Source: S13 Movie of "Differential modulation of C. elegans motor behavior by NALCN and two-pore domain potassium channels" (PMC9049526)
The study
The authors work with the nematode Caenorhabditis elegans and ask how two-pore domain potassium channels (K2P, called TWK in worms; outward potassium "leak") and the NALCN channel (inward flow of sodium and other cations) influence motor behaviour. They make loss-of-function (lf) mutants in twk genes expressed in the motor circuit, combine them, and assess body curvature and touch-triggered movement.

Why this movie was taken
It belongs to the genetic interaction tests between twk-40 and other twk genes. The worm is a double mutant, twk-48(lf) twk-40(lf), on an agar (NGM) plate; the assays used plates with a thin bacterial lawn. The caption says "Forward": in this assay the tail is gently touched with a worm pick to trigger forward locomotion. A companion movie covers backward locomotion. Single view, no fluorescent marker described; no clock, scale bar or labels in the frames seen. Frame interval, scale and the animal's exact age are not stated for the movie.

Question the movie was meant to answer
When both twk-48 and twk-40 are lost, how does the worm move, and what shape does its body take, when forward locomotion is prompted?

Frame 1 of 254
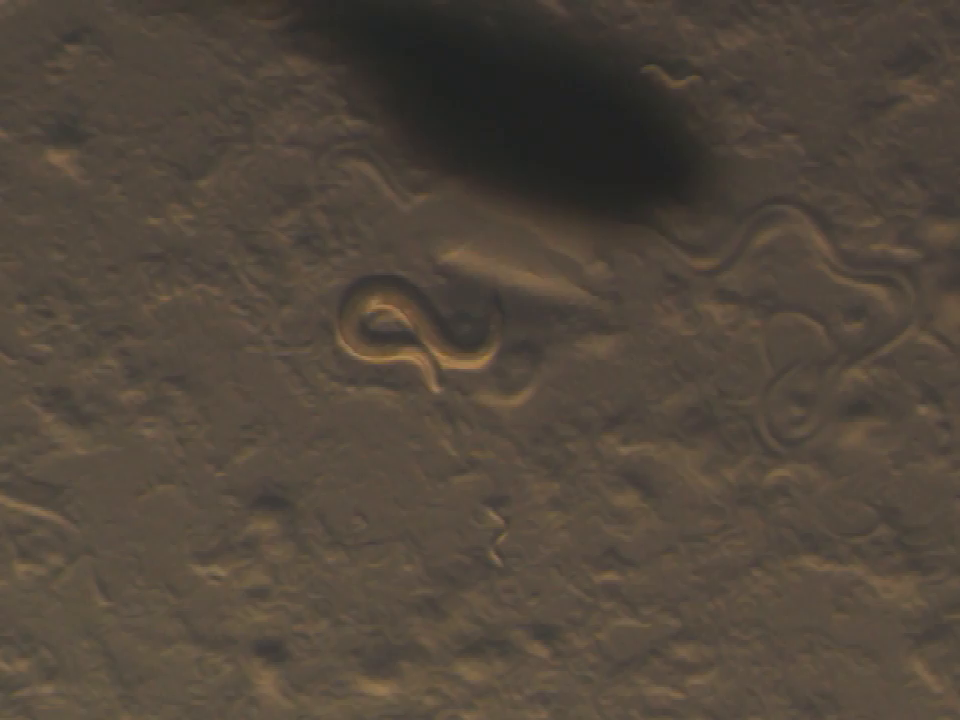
The system is the motor circuit of a crawling nematode. Command interneurons drive motor neurons along the nerve cord: in the wild type, B-type cholinergic neurons excite body-wall muscle for forward movement and A-type neurons for backward movement, while GABAergic neurons relax the opposite side, so that dorsal and ventral bends alternate and travel along the body. How readily these cells fire depends on their resting potential, set partly by outward potassium leak through TWK channels against inward cation leak through NALCN. This worm lacks both TWK-48 and TWK-40, so cells that normally use them should be depolarised and more excitable. A tail touch, which normally excites posterior touch neurons and favours the forward circuit, will test whether that excitability still becomes a propagating wave.

At the start the worm is strongly coiled: one bend is so deep that the body crosses itself, and the bend next to it curves the opposite way into a hook. The muscle is therefore contracting hard on alternating sides, so the worm is not limp, and probably the motor drive is exaggerated. A single frame cannot separate a held coil from a passing deep turn. The thinner, hooked end is probably the tail. The dark out-of-focus object nearby is probably the pick, but no contact is visible yet.

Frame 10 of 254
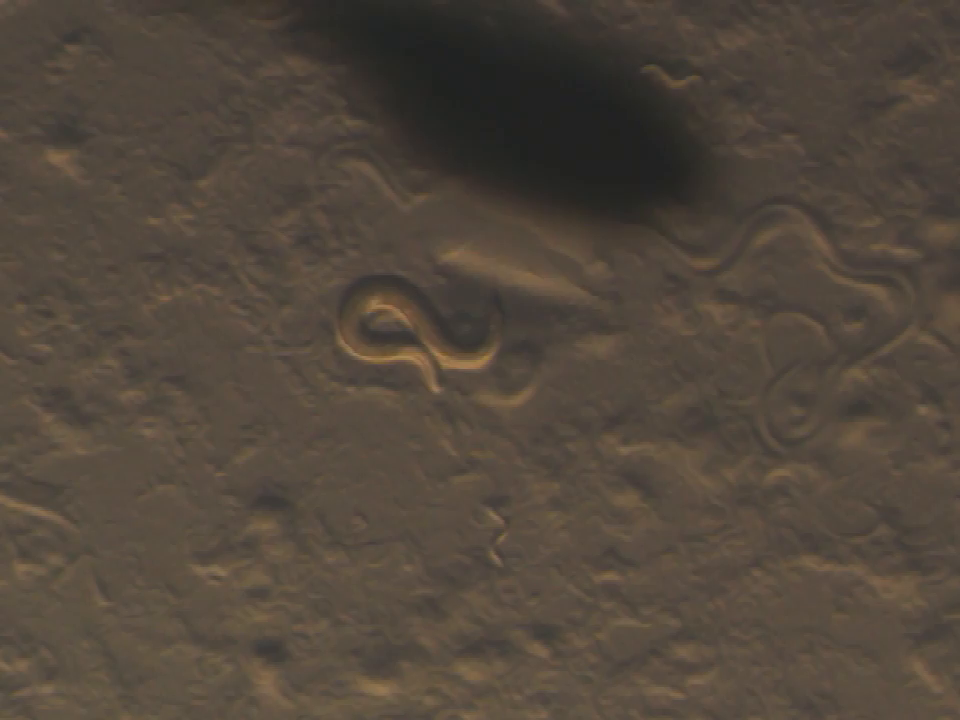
Nothing new can be read about the motor circuit here, because the recording is holding a single moment: the worm, its smaller neighbours, the probable pick and the agar are all the same image as at the start. The lack of movement therefore favours neither a held coil nor a resting worm, and says nothing about whether muscle on the inside of each bend stays contracted. A deep bend caught in passing would look the same.

The posture does carry one clue about the stimulus. The probable pick is out of focus, so it is above the agar, and a long mark like a dent lies in the surface beside the hooked, probable tail end. The pick may have pressed there just before, in which case posterior touch neurons could already have been excited and this need not be the unprompted state. Contact itself is not seen, so that remains a guess.

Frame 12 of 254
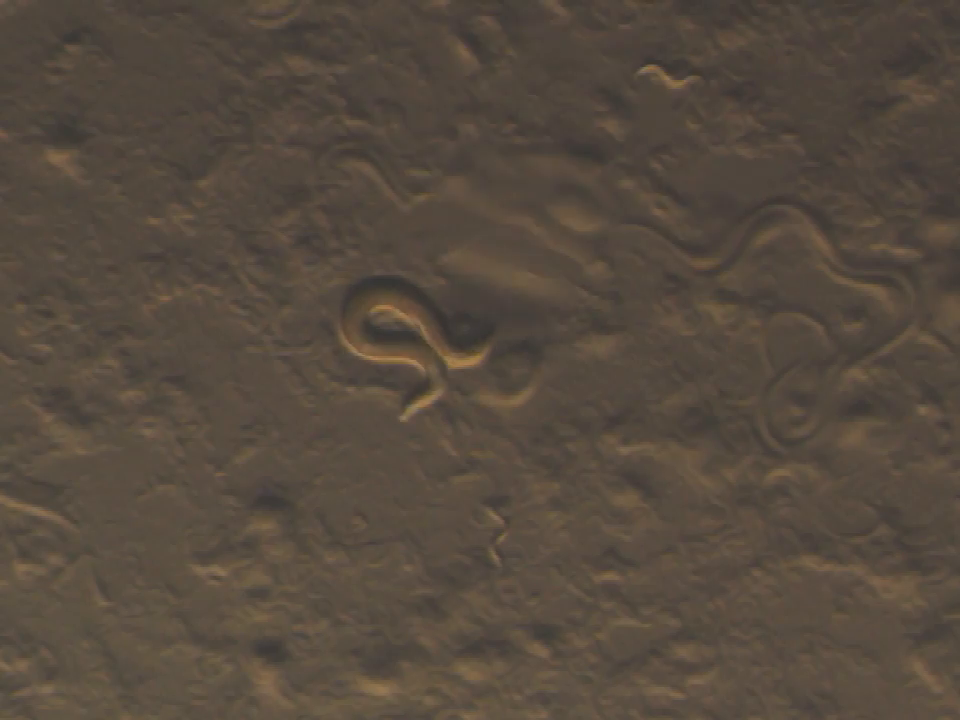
The forward circuit is now probably driving a travelling wave. The end beyond the self-crossing has pushed farther out, while the thin hooked end has drawn in along its own curve. If the thin end is the tail, as it seems, the worm is crawling forward. The large loop stays almost fixed on the agar while the body slides through it, so each segment takes up the bend of the one ahead, contracting and then relaxing in turn. The leading end has also made a new, sharp bend opposite to the loop, so the muscle still alternates sides.

The posture changes in one step as the held image ends, so the start of the movement is not recorded and its delay after any touch cannot be judged. The probable pick is gone but the long dent beside the tail remains, which fits a recent touch there, though no contact is seen. The circuit can thus release the starting coil, and losing both channels has not blocked propagation, but the bends remain very deep, consistent with exaggerated motor drive.

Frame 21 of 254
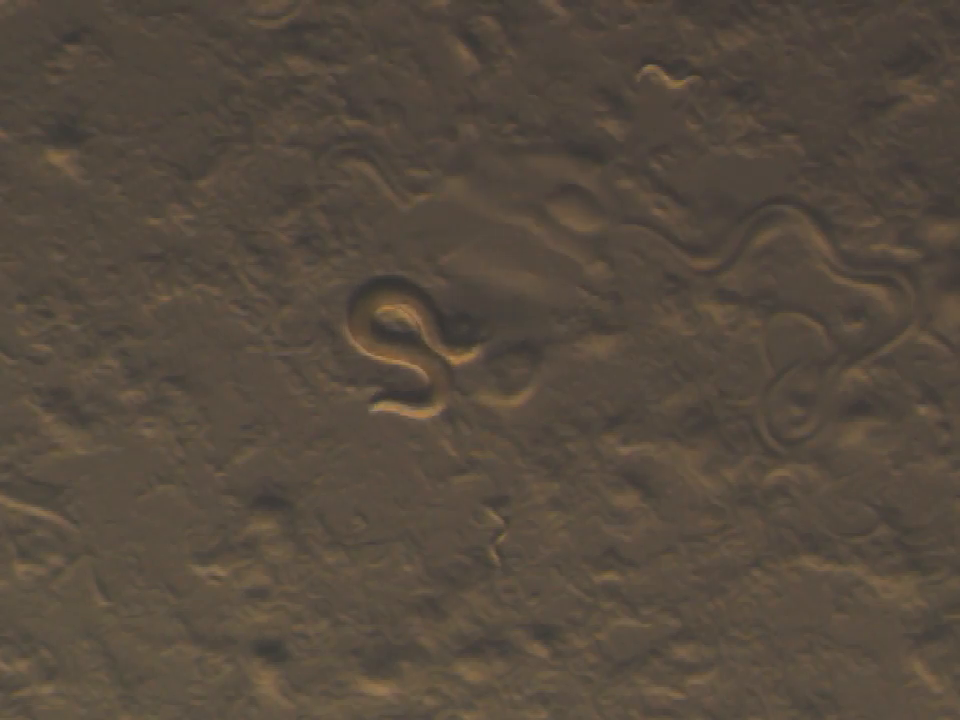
The forward wave is still running: the bend made at the head in the last note is now being handed to the segments behind it. That bend stays at nearly the same spot on the agar while thicker body slides into it, and the head emerges from the far side. Meanwhile the thin end draws in along its hook, supporting its identity as the tail. Muscle on the inside of the bend must therefore contract in successive segments, probably driven by B-type motor neurons, while segments leaving the loop relax and bend the other way.

The new bend has deepened from a sharp kink into a rounded U, turning the head back beneath the loop, so the body now forms a tight S. Propagation thus survives loss of both channels, but the bends remain very deep along the body. Much of the worm's effort goes into following its own curves, giving little net displacement. Excess excitability in motor neurons would fit, though a steering turn after touch could also deepen the head bend.

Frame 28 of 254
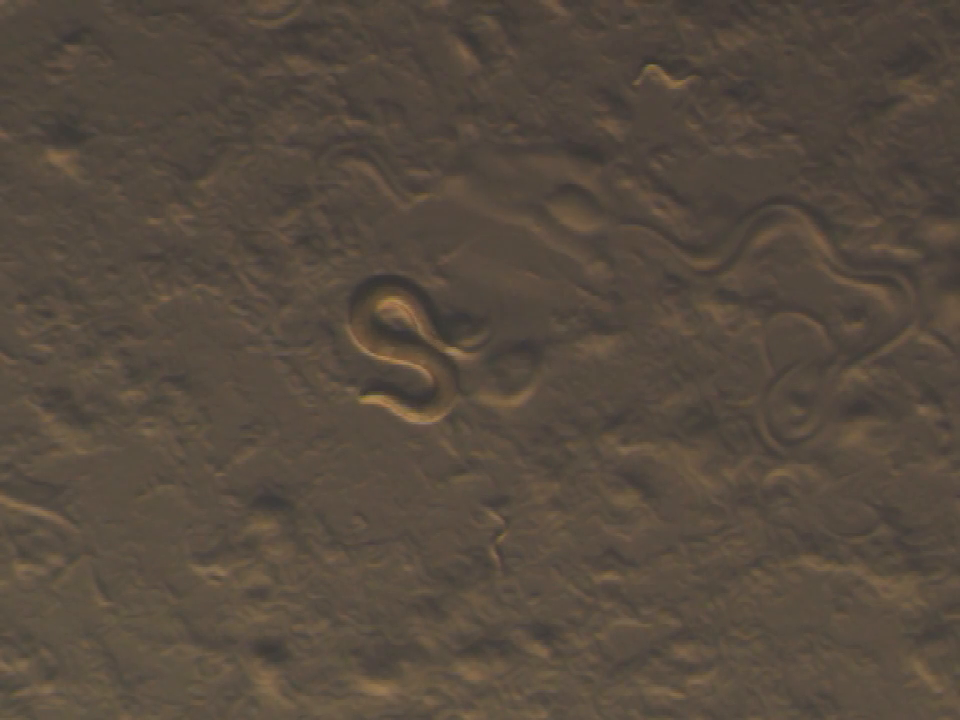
The forward wave continues, and most of this interval's movement feeds body length from the loop into the bend behind the head. The tail has slid well in along its hook, leaving an empty groove in the agar where it had been, which further supports forward crawling. The large loop stays in place as successive segments pass through it, so its inner-side muscle must still contract and relax in sequence.

The head has gained much less ground than the tail. The U behind it has instead widened and bulged outward, so it is not simply following a fixed track: part of the push from behind is probably being spent enlarging this bend. The head tip levels off slightly, perhaps the start of an opposite bend, but so far the change is small. Strong drive to one side, slow to switch, would fit excess excitability after losing both channels, though neither switching nor motor neuron activity is measured here, and a steering turn remains possible.

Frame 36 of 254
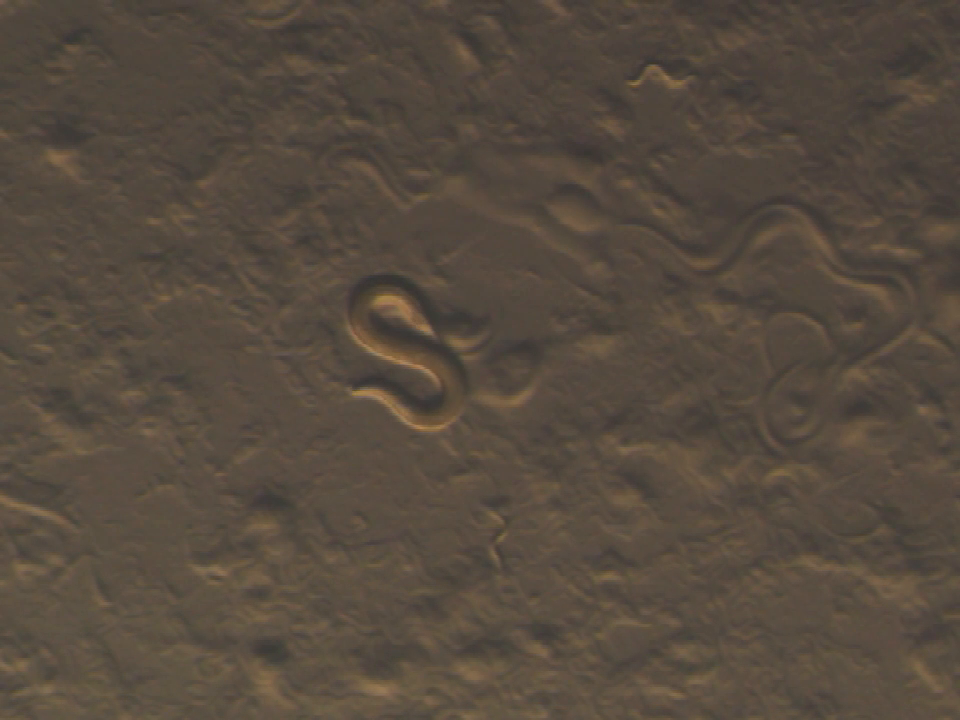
The forward wave has now brought the tail through the self-crossing. The tail has left its old hook, which remains only as an empty groove, and its tapered end now tucks against the mid-body. The coil is therefore being undone by segments following one another through the large loop, which stays at the same place on the agar. Posterior muscle must be taking up that bend in turn, so propagation probably reaches the tail without both channels.

The head again advances much less than the tail. The U behind it bulges slightly farther outward, absorbing some of the body length fed forward. The opposite curve near the head tip is a little clearer, suggesting that the muscle there is starting to switch sides, but it is far shallower than the bends behind. Slow alternation from excess excitability remains possible, as does an ordinary steep turn. The leading tip also looks tapered, so calling it the head still relies partly on the "Forward" caption.

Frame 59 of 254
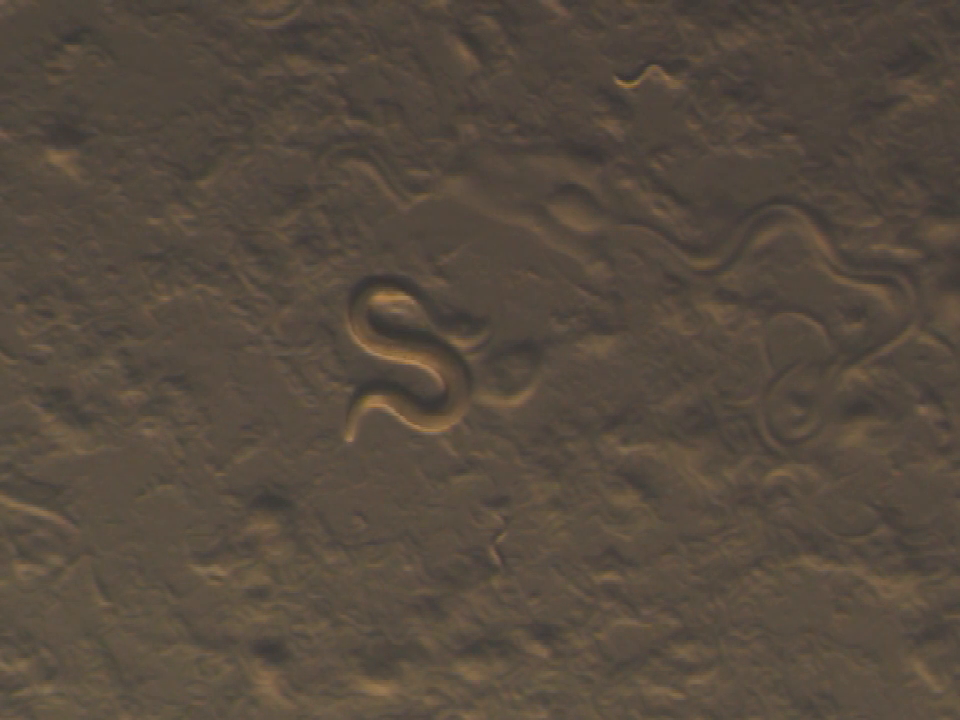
The forward wave falters and then restarts, apparently after the head muscles complete their switch to the opposite side. After a small advance, the head draws back along its own path by less than a body width, then curls round until the shallow opposite curve has become a sharp bend. Meanwhile the U stays almost in place and the tail only creeps inward, several times more slowly than before. Only near the end does the head push out along its new direction, while the tail draws farther into the large loop and the crossing opens, leaving an S with a counter-bend behind the head.

The tail never backs out, so this is not a whole-body reversal: the head shortens and bends by itself, consistent with head motor neurons acting partly independently of those along the nerve cord. Muscle in the U and loop probably kept its tone, though agar friction could also preserve the shape. The full head switch shows that alternation is intact, and it happens without the head touching the body. Its delay fits a hesitant forward circuit, but a normal brief pause while steering is also possible. The tail being drawn in as the head advances strengthens the head identification.

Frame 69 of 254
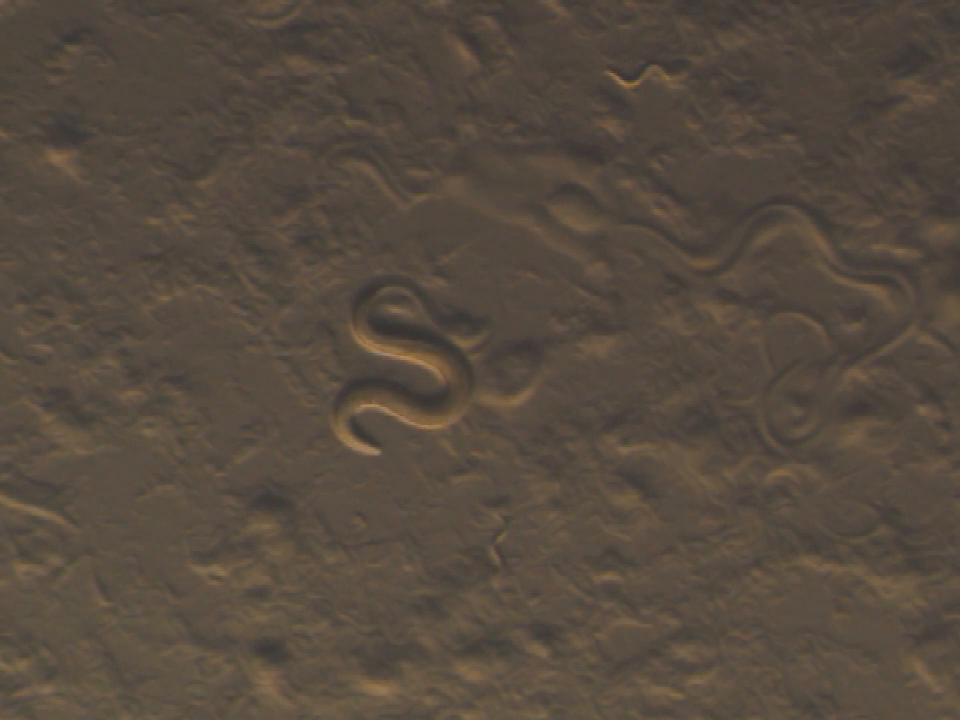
The restarted forward wave now runs smoothly, and the head gains ground steadily instead of stalling. The head pushes out and keeps turning in its new direction, so the counter-bend becomes a deep hook facing back under the body. The U behind it holds its place and shape as segments slide through. The tail meanwhile draws round the large loop, leaving much of it as an empty groove.

Unlike earlier, the U no longer bulges to absorb the length fed forward, so muscle along the body seems better coordinated, probably with B-type neurons passing each bend to the segments behind. The earlier stall was therefore temporary, not a lasting failure of propagation. Each bend still nearly doubles back, so the animal follows a tightly winding path. The repeated depth on both sides argues against a single one-sided steering turn and fits exaggerated drive after loss of both channels, although no wild-type comparison is shown here.

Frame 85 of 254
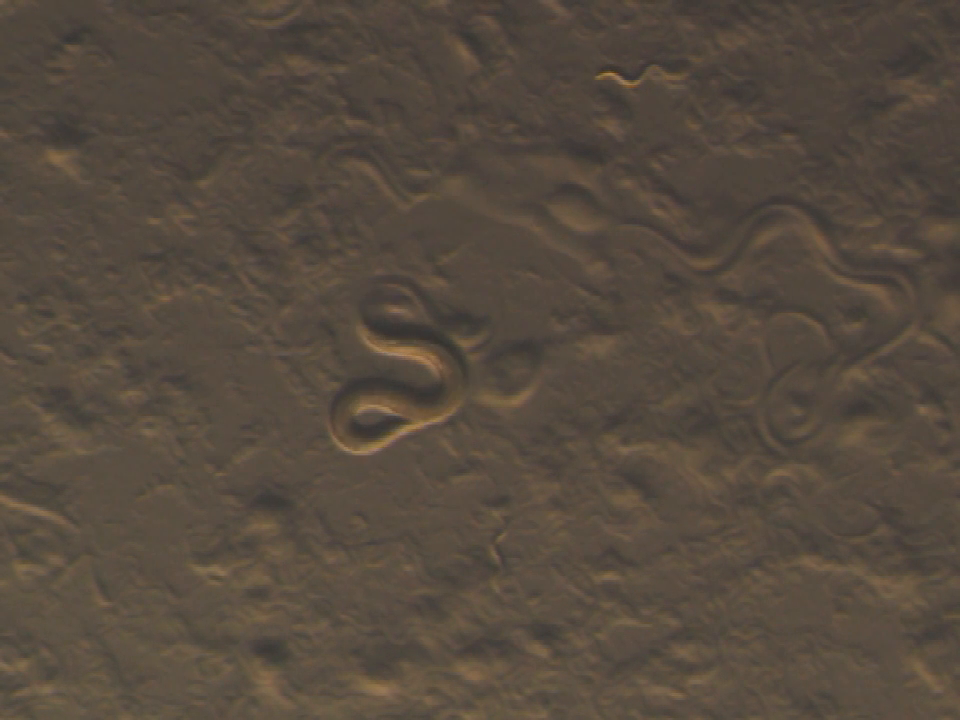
The forward wave keeps running, but the head bend is now so deep that the worm runs into its own body. The head swings back underneath, meets the outer flank of the U, then keeps sliding along that flank, closing the hook into a small loop. The tail is drawn in throughout, leaving almost all of the old large loop as an empty groove, so propulsion continues along the whole body.

The head muscle on the inner side of this bend has therefore stayed contracted well past the point where a shallow crawling bend would switch. Prolonged drive to that side, from over-excitable motor neurons, would fit. After contact, the head straightens along the flank, but the body and the surface film may be guiding it, so this need not mean that the muscle has switched sides. Contact does not trigger a visible reversal, suggesting that the forward state is holding. The wave still propagates; its excessive depth is what costs the animal distance.

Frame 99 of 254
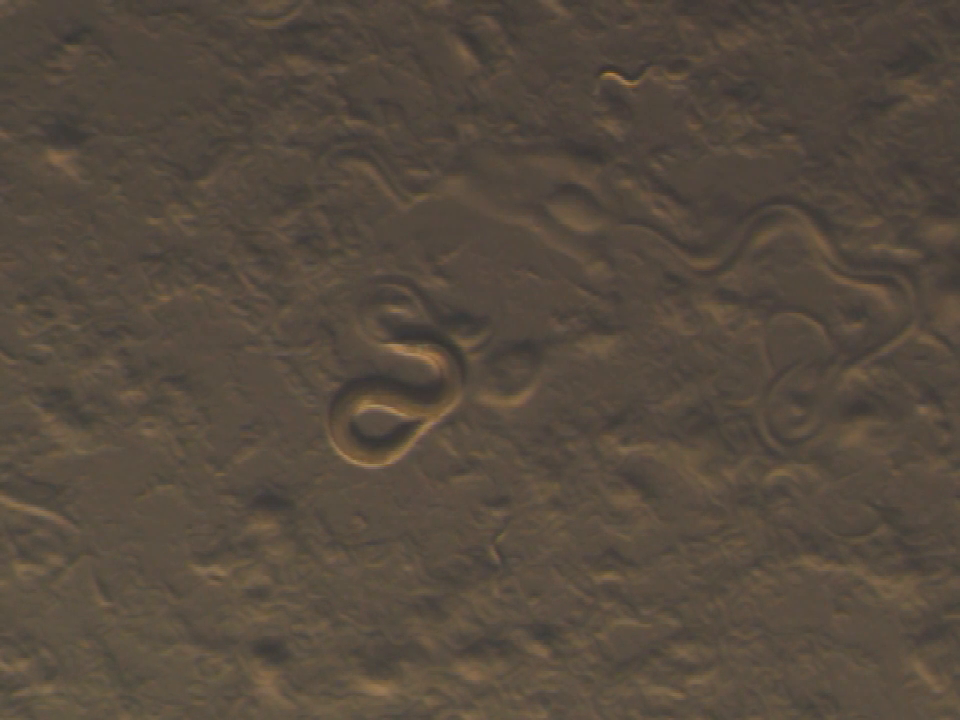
The forward wave continues in the rear of the body, but the head gains little visible ground, so the length fed forward goes into the head loop. The tail slides steadily out of the old large loop, which is now an empty groove, and enters the arm leading to the U. The U stays in place as more posterior segments take up its bend, so contraction and relaxation are still being handed along.

The head stays against the flank of the U, where its tip is hard to separate from the body. The loop behind it grows from a narrow teardrop into a wider, rounder one. Bulging, as seen earlier in the U, has thus returned at this bend. Inner-side muscle there may be relaxing slightly, but push from behind against an obstructed head could open the loop passively. No reversal is visible, so the forward circuit probably remains dominant, with its output largely spent on reshaping the coil.

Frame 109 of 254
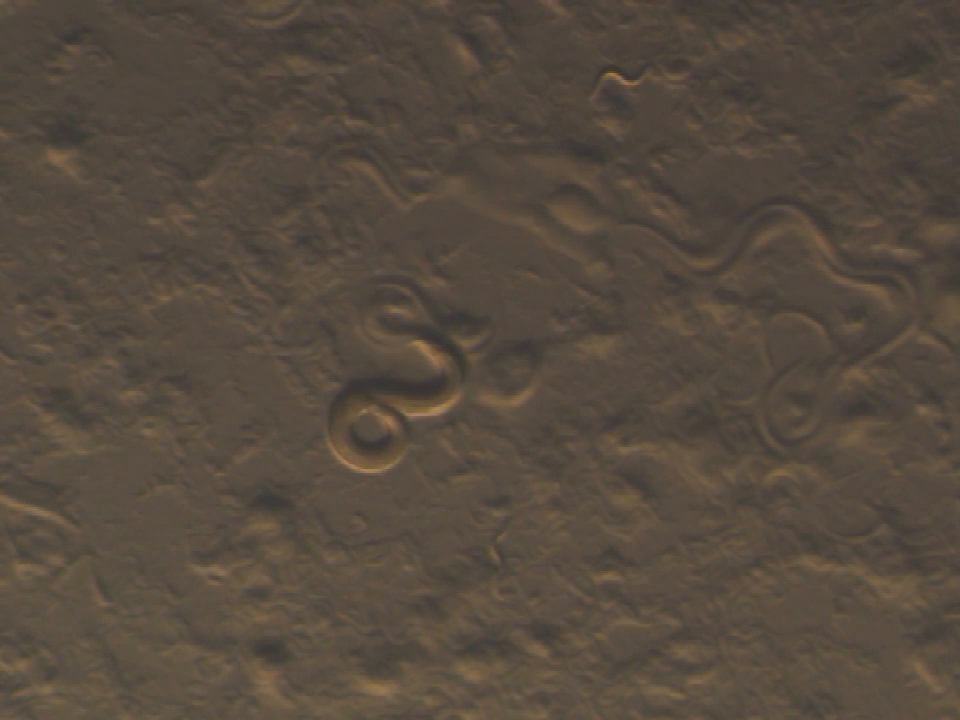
The head muscles now curl the worm into a closed ring while the forward wave keeps feeding body length in from behind. The head quickly comes off the flank of the U and turns inward to meet the body nearer its own loop, changing the open teardrop into a tight circle. It then slides more slowly along the inside of that ring, narrowing the central space, so the front of the body bends through roughly a full turn. Meanwhile the tail keeps drawing along the arm toward the U and leaves more empty groove.

This weakens my suggestion that inner-side muscle was relaxing: the head was more likely held straight by the flank and curled once free. Drive to that side has probably persisted instead of alternating, as over-excitable motor neurons might produce, although the ring itself may now guide the head. The rear still propagates its bends, so the striking failure is in limiting or switching the head bend, and forward drive ends up as coiling.

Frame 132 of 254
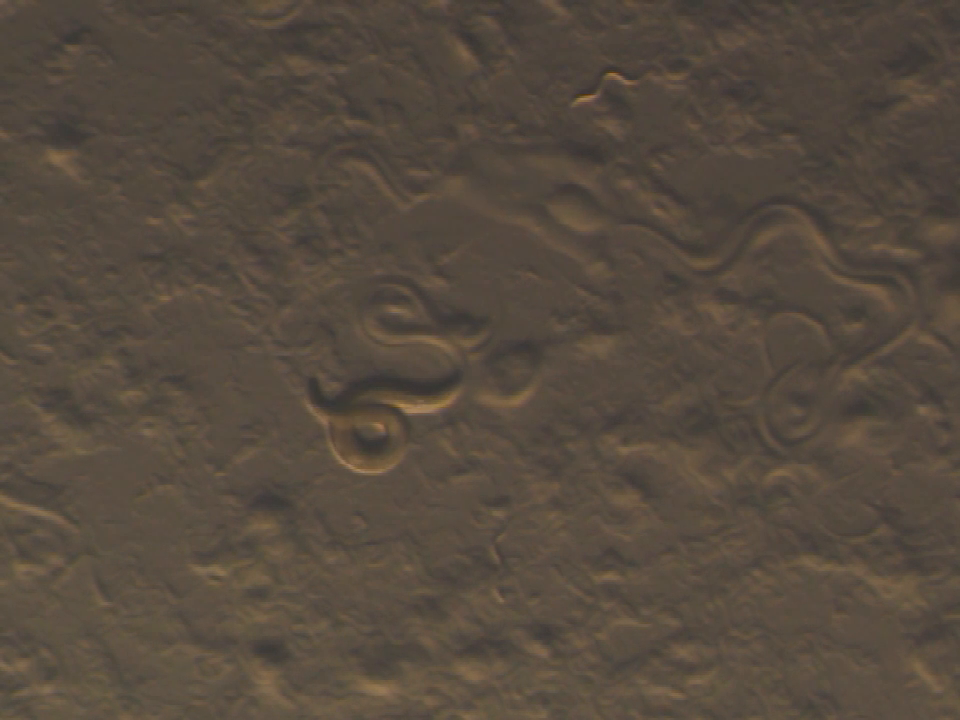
The forward wave carries the head right round its own ring and out across the body, and the head muscles finally switch sides. The head tip first emerges beyond the crossing, heading away from the U. It then extends further and bends away from the ring, opposite to the turn it has just made. The tail follows into the U and leaves the arm behind it as an empty groove, while the ring stays in place, so successive segments are still taking up its bend.

My suggestion of a failure to switch was too strong: the switch is late, after about a full turn, but it happens. Prolonged activity in over-excitable head motor neurons, slow to yield to the opposing side, would fit, although the ring may have guided the head. The worm again has a self-crossing loop beside an opposite bend, much as it began, so the starting coil was probably left by the same kind of deep wave.

